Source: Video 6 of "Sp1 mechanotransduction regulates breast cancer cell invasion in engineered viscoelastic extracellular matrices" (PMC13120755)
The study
The authors embed mammary epithelial and breast cancer cells in 3D alginate-collagen I hydrogels whose stiffness, stress relaxation and collagen density are tuned independently (two levels each, eight matrices), and examine cell shape, invasion, migration and gene expression.

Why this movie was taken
It belongs to the single-cell migration assay. MDA-MB-231 metastatic breast cancer cells were stained with the R18 membrane dye before encapsulation and imaged live on day 2 by confocal microscopy (10x air objective). The single grey channel is presumably R18; the view is probably a maximum projection of a stack about 100 µm thick. The caption does not name the matrix; from the order of the videos it is probably stiff, slow relaxing, high collagen (2 mg/ml), but this is inferred. Single panel, scale bar 200 µm. The paper states about 16 h of recording; the printed clock (0:00:00 to 0:01:06) does not fit this and may be counting frames (about 67 distinct).

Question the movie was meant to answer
How do individual cells in this matrix behave over time, in position and in shape?

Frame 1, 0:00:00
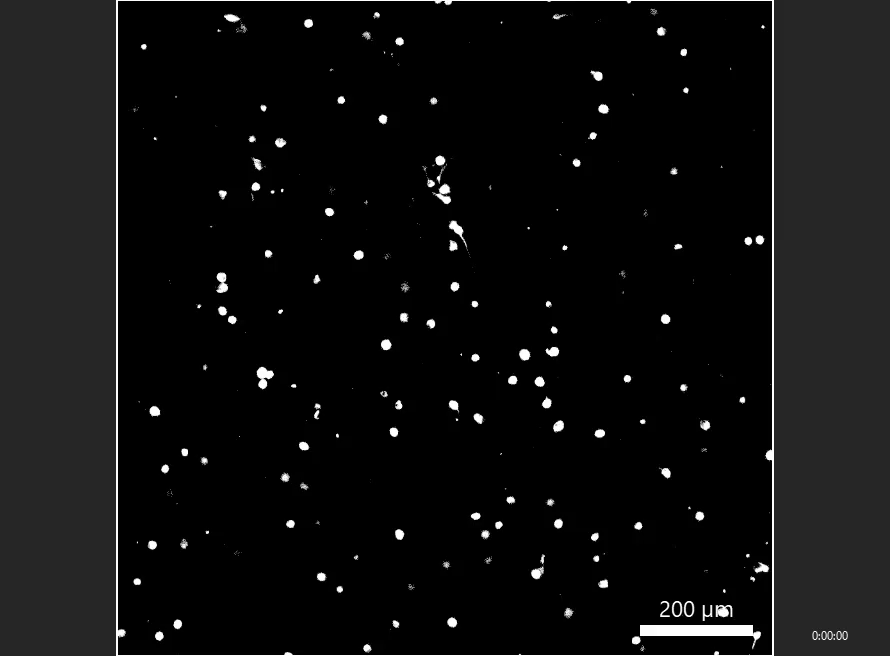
MDA-MB-231 cells, mesenchymal-like breast cancer cells, sit singly in a hydrogel where alginate sets the mechanics and collagen I supplies the ligand. In other collagen work, these cells move by gripping fibres through integrins, extending actin-rich protrusions and pulling with actomyosin. Alginate offers no native integrin sites, and mammalian cells do not make the enzyme to degrade it, so a cell confined in its nanometre-scale mesh must push the matrix open, which is easier if the bonds relax under load. If this is the stiff, slow-relaxing, collagen-rich gel, as inferred, ligand is plentiful but yielding space is scarce; the movie asks whether cells still change shape and move.

On day 2 most cells remain rounded and scattered, about 10–20 µm across, suggesting the matrix still confines them, or that they have not built enough adhesion to spread. A minority have broken symmetry: near the centre, one elongated cell sends out a thin, curved process some 60–70 µm long, and a small group just above it bears fine extensions, perhaps along collagen-rich paths. Touching pairs could be divided daughters or cells encapsulated together. R18 marks membrane, so the smallest specks are probably debris or blebs. One frame cannot show motility or viability.

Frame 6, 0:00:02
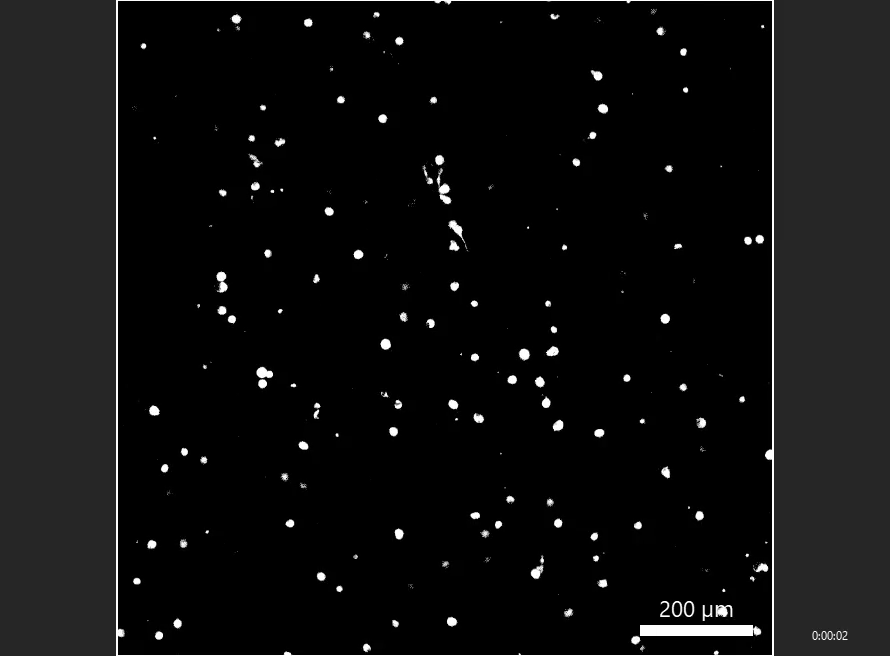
The few spread cells are remodelling their protrusions while the rounded majority stay put, so in this matrix shape activity is confined to a minority and is reversible. The elongated central cell loses the faint, curved far end of its process, leaving a shorter, straighter strand, while its body barely moves. Its tip has probably lost grip on collagen and been drawn in by actomyosin, although a thin end could also have slipped below detection. Near the top edge on the left, a spindle-shaped cell becomes compact and round, and a tailed cell at the lower right corner also shortens. Detachment and cortical contraction would explain this; mitotic rounding is possible but unproven. In the group above the central cell, one cell still keeps a slender extension.

A few cells on the right side shift by roughly 10 µm, while most round cells move no more than the slight drift of the whole field. If about 67 frames span 16 h, this took roughly half an hour, too short to call the rounded cells immobile or non-viable.

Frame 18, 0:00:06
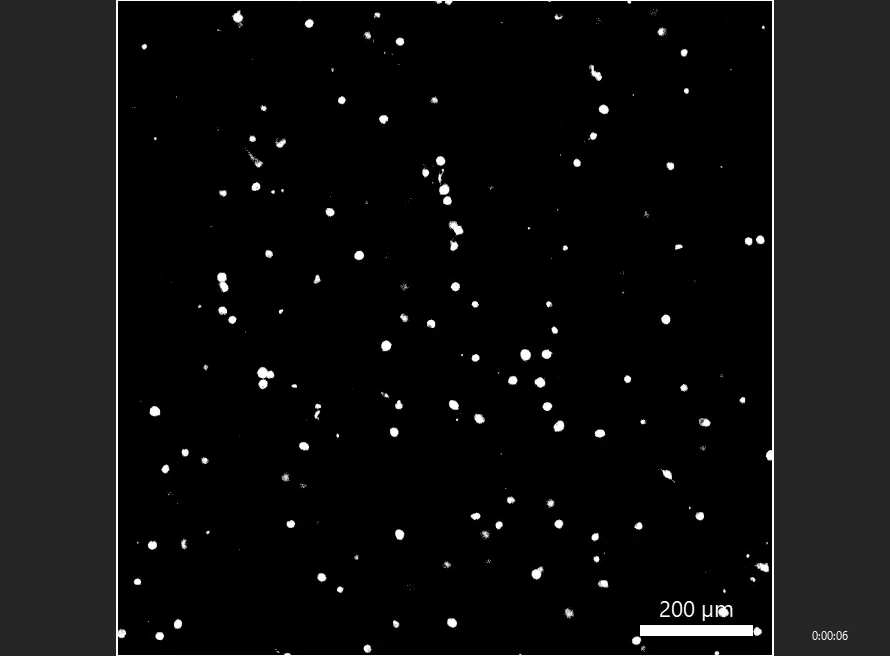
Spread cells go on retracting while others start to polarise, so rounded and elongated look like interchangeable states rather than fixed cell types. The central cell pulls in the rest of its process early in the interval without following it. Because the whole strand is now gone, retraction is better supported than fading below detection. In the group above, the left cell does the opposite: its body moves up into its slender extension and rounds up near the former tip, about 16 µm away. Probably its tip kept its collagen grip while its rear let go, whereas the central cell's tip slipped, so the alginate does not hold every cell body in place.

One cell right of centre also moves. It becomes dumbbell-shaped, then rounds up at its leading end about 12 µm away, leaving a small trailing remnant that disappears. This suggests squeezing through a narrow gap with actomyosin contracting the rear, although the nucleus is not labelled. Meanwhile a cell at the lower right becomes a spindle with a fine tip, and one at the upper right elongates. Most rounded cells stay put over what may be about an hour.

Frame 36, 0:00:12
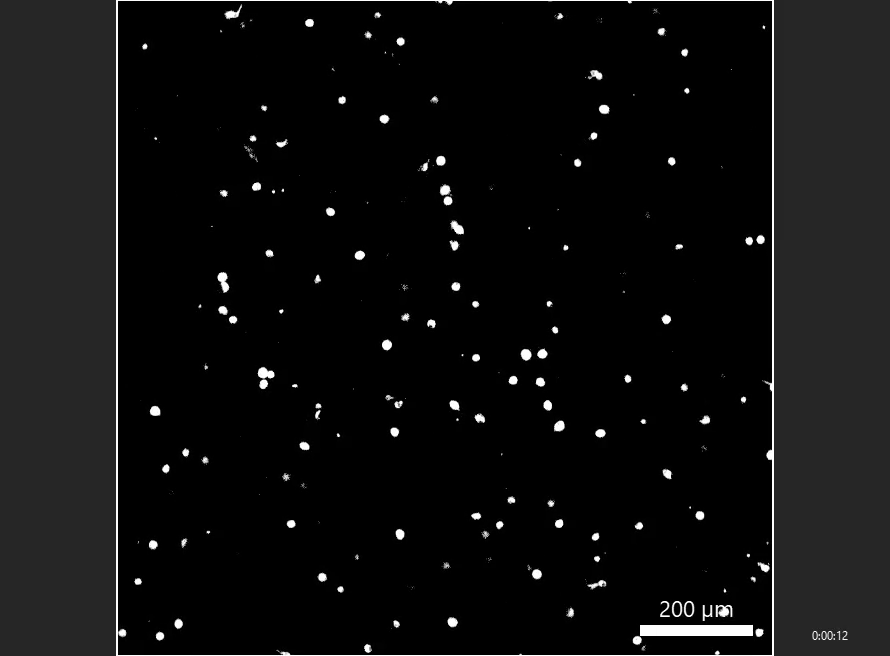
Rounded cells are re-extending while spindles round up, so the shape change runs in both directions. The cell near the top edge on the left, which had rounded earlier, elongates again and sends out a fine branch. It stays a single cell, which argues against mitotic rounding and favours detachment followed by renewed protrusion. In the central group, the left cell also re-extends, toward its round neighbour, and its body shifts about 10 µm. Beside it, a slender cell slides down onto a larger round cell and is lost against it, so a thin cell can pass where a round one stays put. A cell at the lower right, above the scale bar, turns from compact to a branched spindle roughly 30 µm long. Meanwhile, the spindle farther up on that side loses its fine tips.

Right of centre, one of a neighbouring pair moves about 8 µm toward the other, stays almost round and briefly shows a small bulge on its upper, leading side. A short-lived, bleb-like front is plausible, but matrix relaxation could contribute. Most cells remain caged over what may be 1.5 hours. The active cells probably cycle between collagen grip and contraction, gaining little ground.

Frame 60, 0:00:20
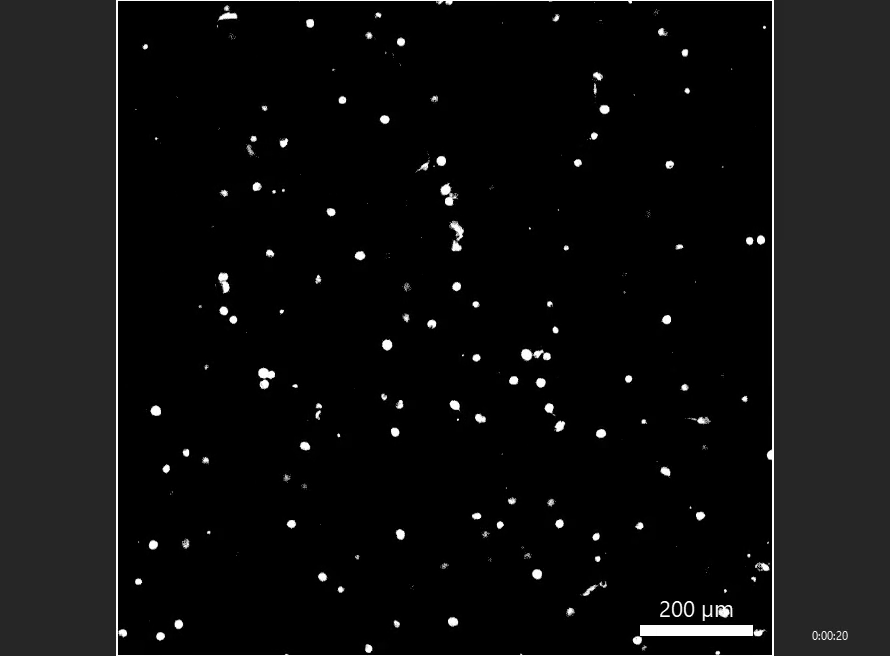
More of the active cells extend processes than retract them in this interval, so protrusion is gaining locally, though net travel stays small. The branched cell above the scale bar becomes an oblique spindle about 45 µm long, and its main mass shifts 10–15 µm along that axis, so here elongation comes with modest displacement. A compact cell farther up on the right grows a thin process, reaching about 45 µm overall without its body advancing. At the upper right, another extends toward its neighbour. In the central group, cells spread until two nearly touch. These processes probably grip collagen and can deform, but the alginate resists the larger cell body.

In the pair right of centre, the right-hand cell probably divides. It deforms, rounds up to about 20 µm across for perhaps half an hour, then in one time step becomes two rounded bodies about 15 µm across, each close to half its apparent volume. They appear about 18 µm apart, a small piece between them, before settling back into contact. In other work, dividing cells push collagen and alginate open along the division axis (PMC7887597). Without a nuclear label division is not proven, but squeezing or fragmentation fits less well. Most rounded cells remain caged for what may be two hours.

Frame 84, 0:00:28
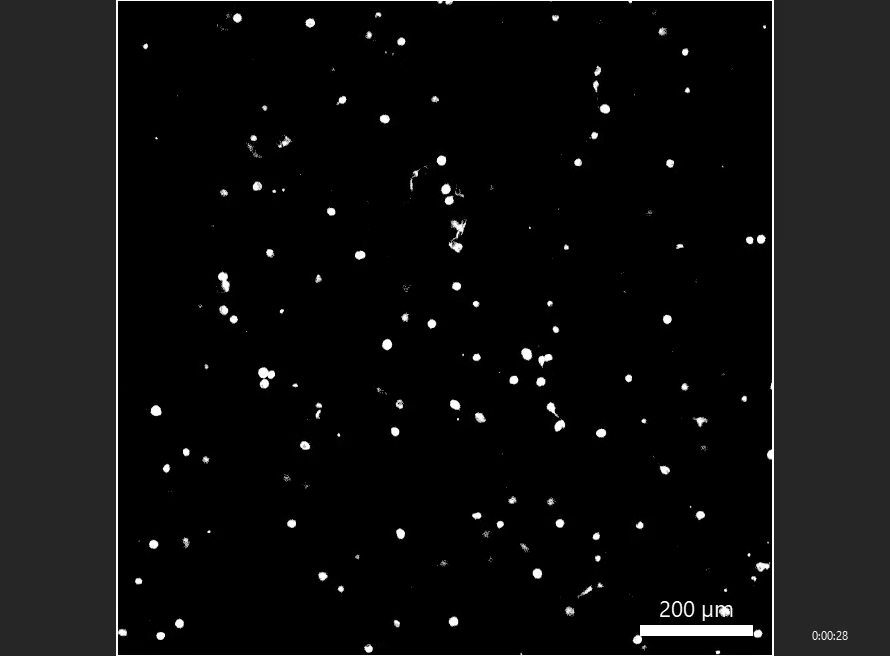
Active cells keep cycling between spreading and contraction, and when one moves it does so in short steps of about one cell diameter. The spindle near the top edge on the left rounds up abruptly at its right-hand end, its centre about 10 µm away, leaving only faint material behind. Its rear grip probably failed and actomyosin pulled the body forward. The left cell of the central group works more slowly, sending a curved process about 40 µm long away from its round neighbour and shifting its body the same way. Protrusion alone does not ensure travel: the cell at the right that grew a thin process draws it in and becomes compact, gaining no ground.

Near the upper right, the cell that had extended toward its neighbour fills out along that process, gathers into a compact form, then at the end becomes two similar bodies about 25 µm apart. Division along its long axis is plausible, since MDA-MB-231 cells can divide while elongated in collagen (PMC4872764), but two overlapping cells could look the same. Right of centre, a round cell repeatedly reaches its lower neighbour with a thin strand while both bodies stay put. The two probable daughters above it stay in contact; one becomes wedge-shaped, as a living cell would. Most other cells remain caged for what may be two hours.

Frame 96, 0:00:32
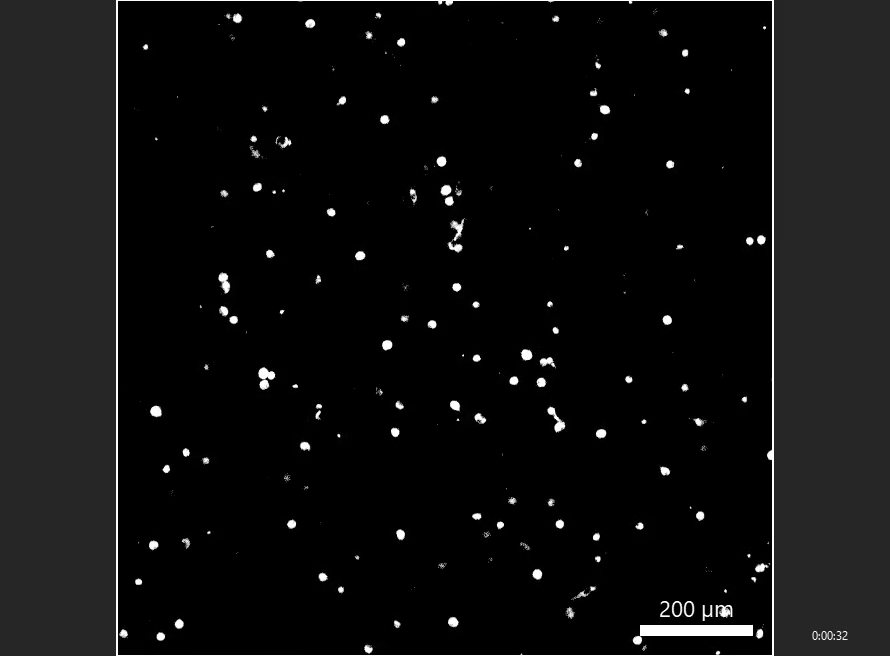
A few active cells now gain real ground by extending, releasing one end and contracting toward the other. The left cell of the central group withdraws the curved arm nearest its round neighbour, becomes a narrow spindle, then rounds up with its centre nearly 30 µm farther along. Loss of grip at the rear, followed by actomyosin contraction, would explain this; the earlier slow spreading probably prepared the step.

Near the upper right, the two bodies that have just separated move in opposite directions, their separation growing from about 25 to 50 µm. That argues against one stretched cell, and suits daughters of a division as well as two cells that had been touching. The lower one briefly sends a fine strand to a round neighbour, which does not move.

In the probable daughter pair right of centre, one cell loses its point while the other grows a short tail. Independent shape changes further favour two living cells over fragments. Most rounded cells still hold their places, so local matrix yielding or better adhesion may distinguish the movers.

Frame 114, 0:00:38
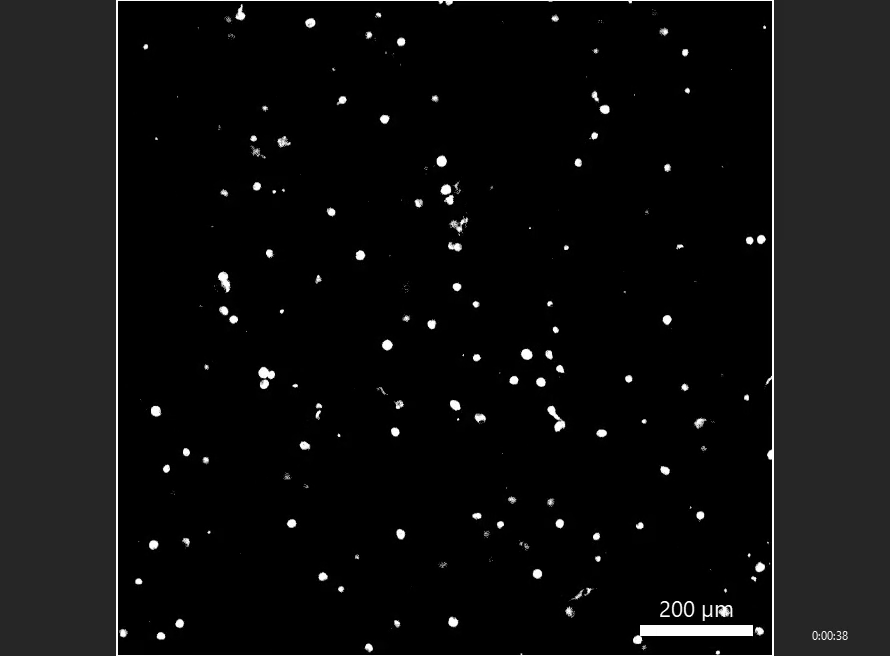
Neighbouring cells are pulling away from each other, and both members of each pair survive the split as active cells. In the probable daughter pair right of centre, the two first stretch out along a shared diagonal. The lower one carries a fine tip ahead of it, then each becomes compact, leaving their centres about 32 µm apart instead of roughly 15. Separate travel excludes a single constricted cell and makes fragments unlikely, and each step fits front grip followed by contraction. Near the upper right, the gap between the two cells that parted earlier widens from about 50 to 80 µm, mostly because the upper one moves off. Their opposite paths could reflect contact repulsion, separation after division or simply separate collagen tracks.

Travel is not always persistent: the left cell of the central group compacts and turns, shifting about 17 µm toward the two touching round cells and undoing part of its sideways gain. The spread cell beside them withdraws the arm reaching the pair below, while the cell near the top edge on the left sends out a new spike. Near the lower right corner, a long-elongated cell draws in its ends and rounds up in place. Most rounded cells still remain in place.

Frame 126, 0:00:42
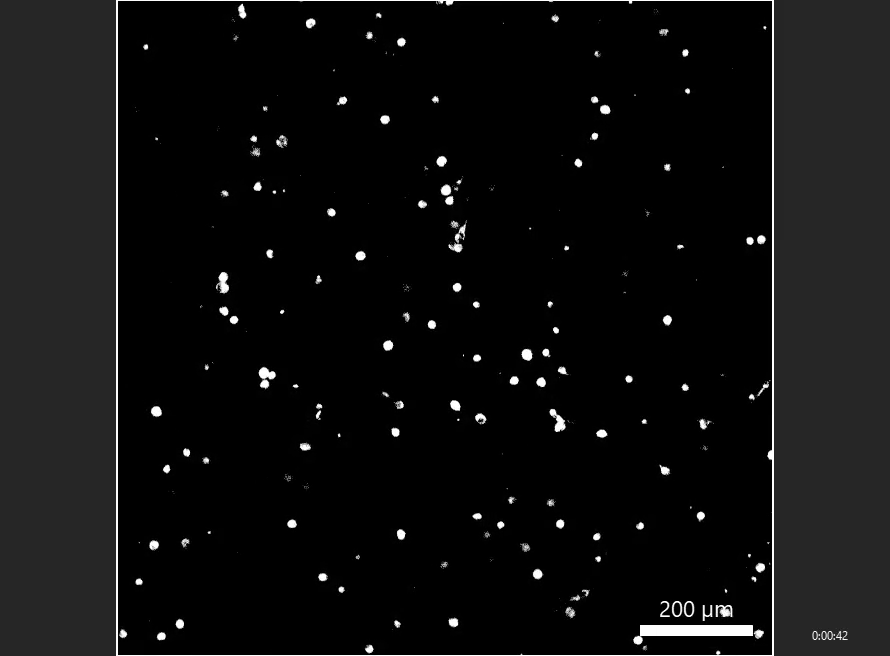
Spread cells again use neighbours, or the tracks leading to them, as places to reach, while the bodies advance only short distances. At the right edge, an elongated cell works its way into view and sends a thin process down to a small round cell. That round cell shifts about 10 µm toward the process only late, as the two come close. Traction passed through collagen, or direct contact, could have drawn it, although it may have moved by itself. In the central group, the spread cell re-extends toward the pair below, reversing its recent withdrawal, and the left cell rounds up, drifting another 7 µm toward its neighbours.

The pair right of centre keeps parting, from about 32 to 43 µm, and the lower cell sprouts fine tips on its far side, so its polarity outlasts rounding. Below them, the round cell that has been reaching its lower neighbour with a strand thickens that bridge while its own rounded end shrinks. Its mass is therefore passing into the process, as contraction behind a gripping tip would produce, while the neighbour holds its place. Most rounded cells remain caged.

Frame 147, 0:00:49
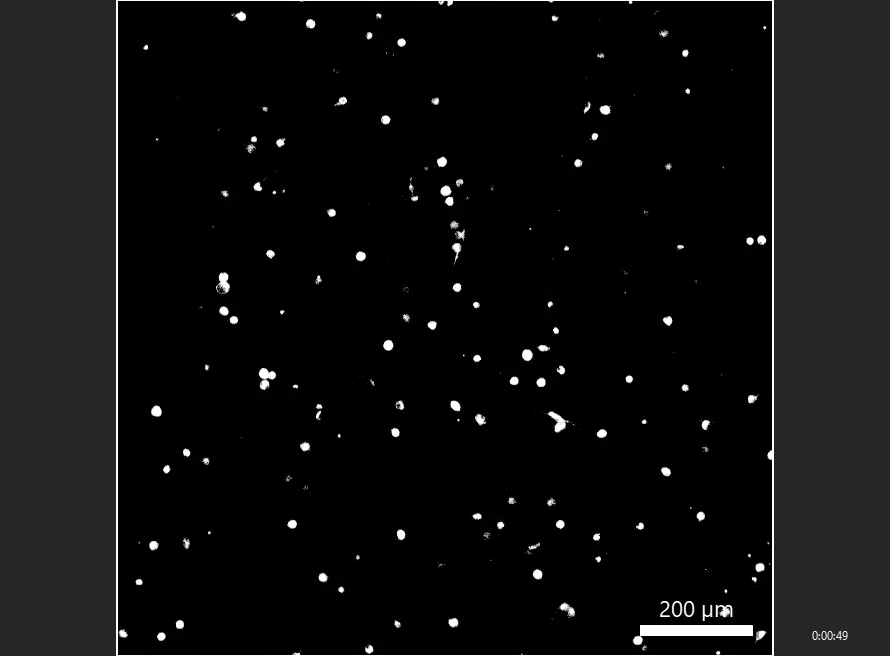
Active cells keep taking crawling steps: they extend, then draw the body toward one end. At the right edge, the elongated cell contracts onto the small round cell it had reached, leaving a single body about 16 µm across there, nearly 30 µm from its former main mass. The round cell sat there long before the other arrived, so two cells now overlap; stacking in depth, tight contact or engulfment could each look like this. The branched cell above the scale bar also takes a large step, contracting its spindle and rounding up about 35 µm away against a round neighbour.

The left cell of the central group reverses its drift, stretching into a curved spindle and shifting its centre roughly 24 µm. The cells below become more compact, then the lowest sends a fine process toward the round cell beneath.

The parting pair separates further, to about 50 µm, as the upper cell elongates and the lower loses its tips. Below it, the bridging cell becomes a thick spindle reaching its neighbour's side, with fine threads from both ends, so it is now spread rather than rounded. Most rounded cells still hold position.

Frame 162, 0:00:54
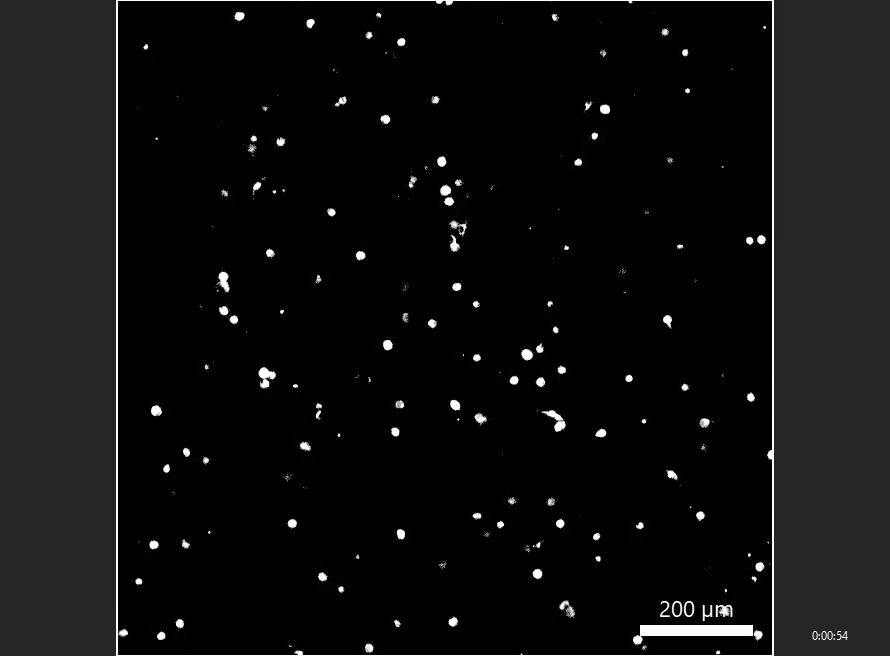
The spread cells keep redirecting their protrusions, so their polarity outlasts single steps only weakly. The lowest cell of the central group loses its fine process early without following it, then late sends a new arm the opposite way, toward the spread cell above, its body still in place. Its first grip probably failed to overcome the alginate. The left cell instead contracts its spindle into one end, recentring about 20 µm away.

In the parting pair, the upper cell compacts beside a large round neighbour, its gap from the lower cell now about 54 µm. The thick spindle below stretches a slender arm away from the neighbour it had reached, while their contact narrows to a notch. It is probably repolarising to leave, its neighbour still unmoved.

Two cells on the right that had protruded earlier and then gone quiet resume. One at the lower right becomes a spindle shifted about 12 µm, and one above it, whose earlier process was withdrawn, grows a short tail on its other side. Rounding can therefore be a pause between bouts of activity, although most round cells remain caged.

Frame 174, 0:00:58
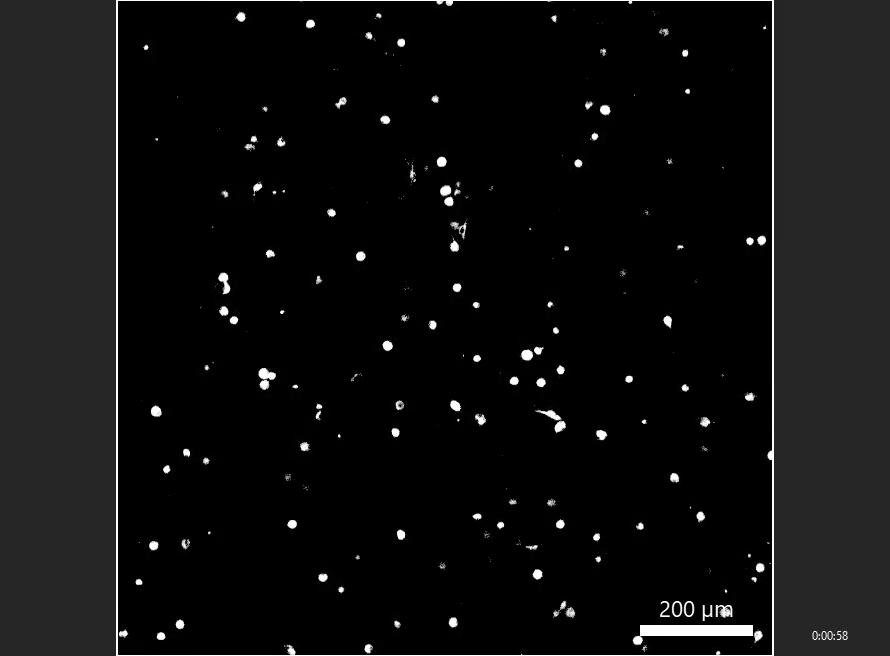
Cells that resumed activity now end their bouts differently, one with a completed step and one in place. The lower-right spindle contracts into its lower, leading end, recentring about 7 µm farther on as its trailing tip is drawn in, and rounds up there. With its earlier stretch this makes a step of about 19 µm, one cell diameter. The tailed cell above it largely withdraws its tail without moving. Holding the front while the rear lets go probably makes the difference, since both face the same alginate.

The left cell of the central group does the reverse: its compact body lengthens early into a spindle with fine tips, shifting about 15 µm toward one end. The lowest cell keeps the arm it sent upward for most of the interval, then largely withdraws it.

Below the parting pair, the slender arm advances its tip about 10 µm while the rounded neighbour stays put and the notch between the two cells deepens. The parting pair holds its gap, so that separation has paused. Most round cells remain caged.

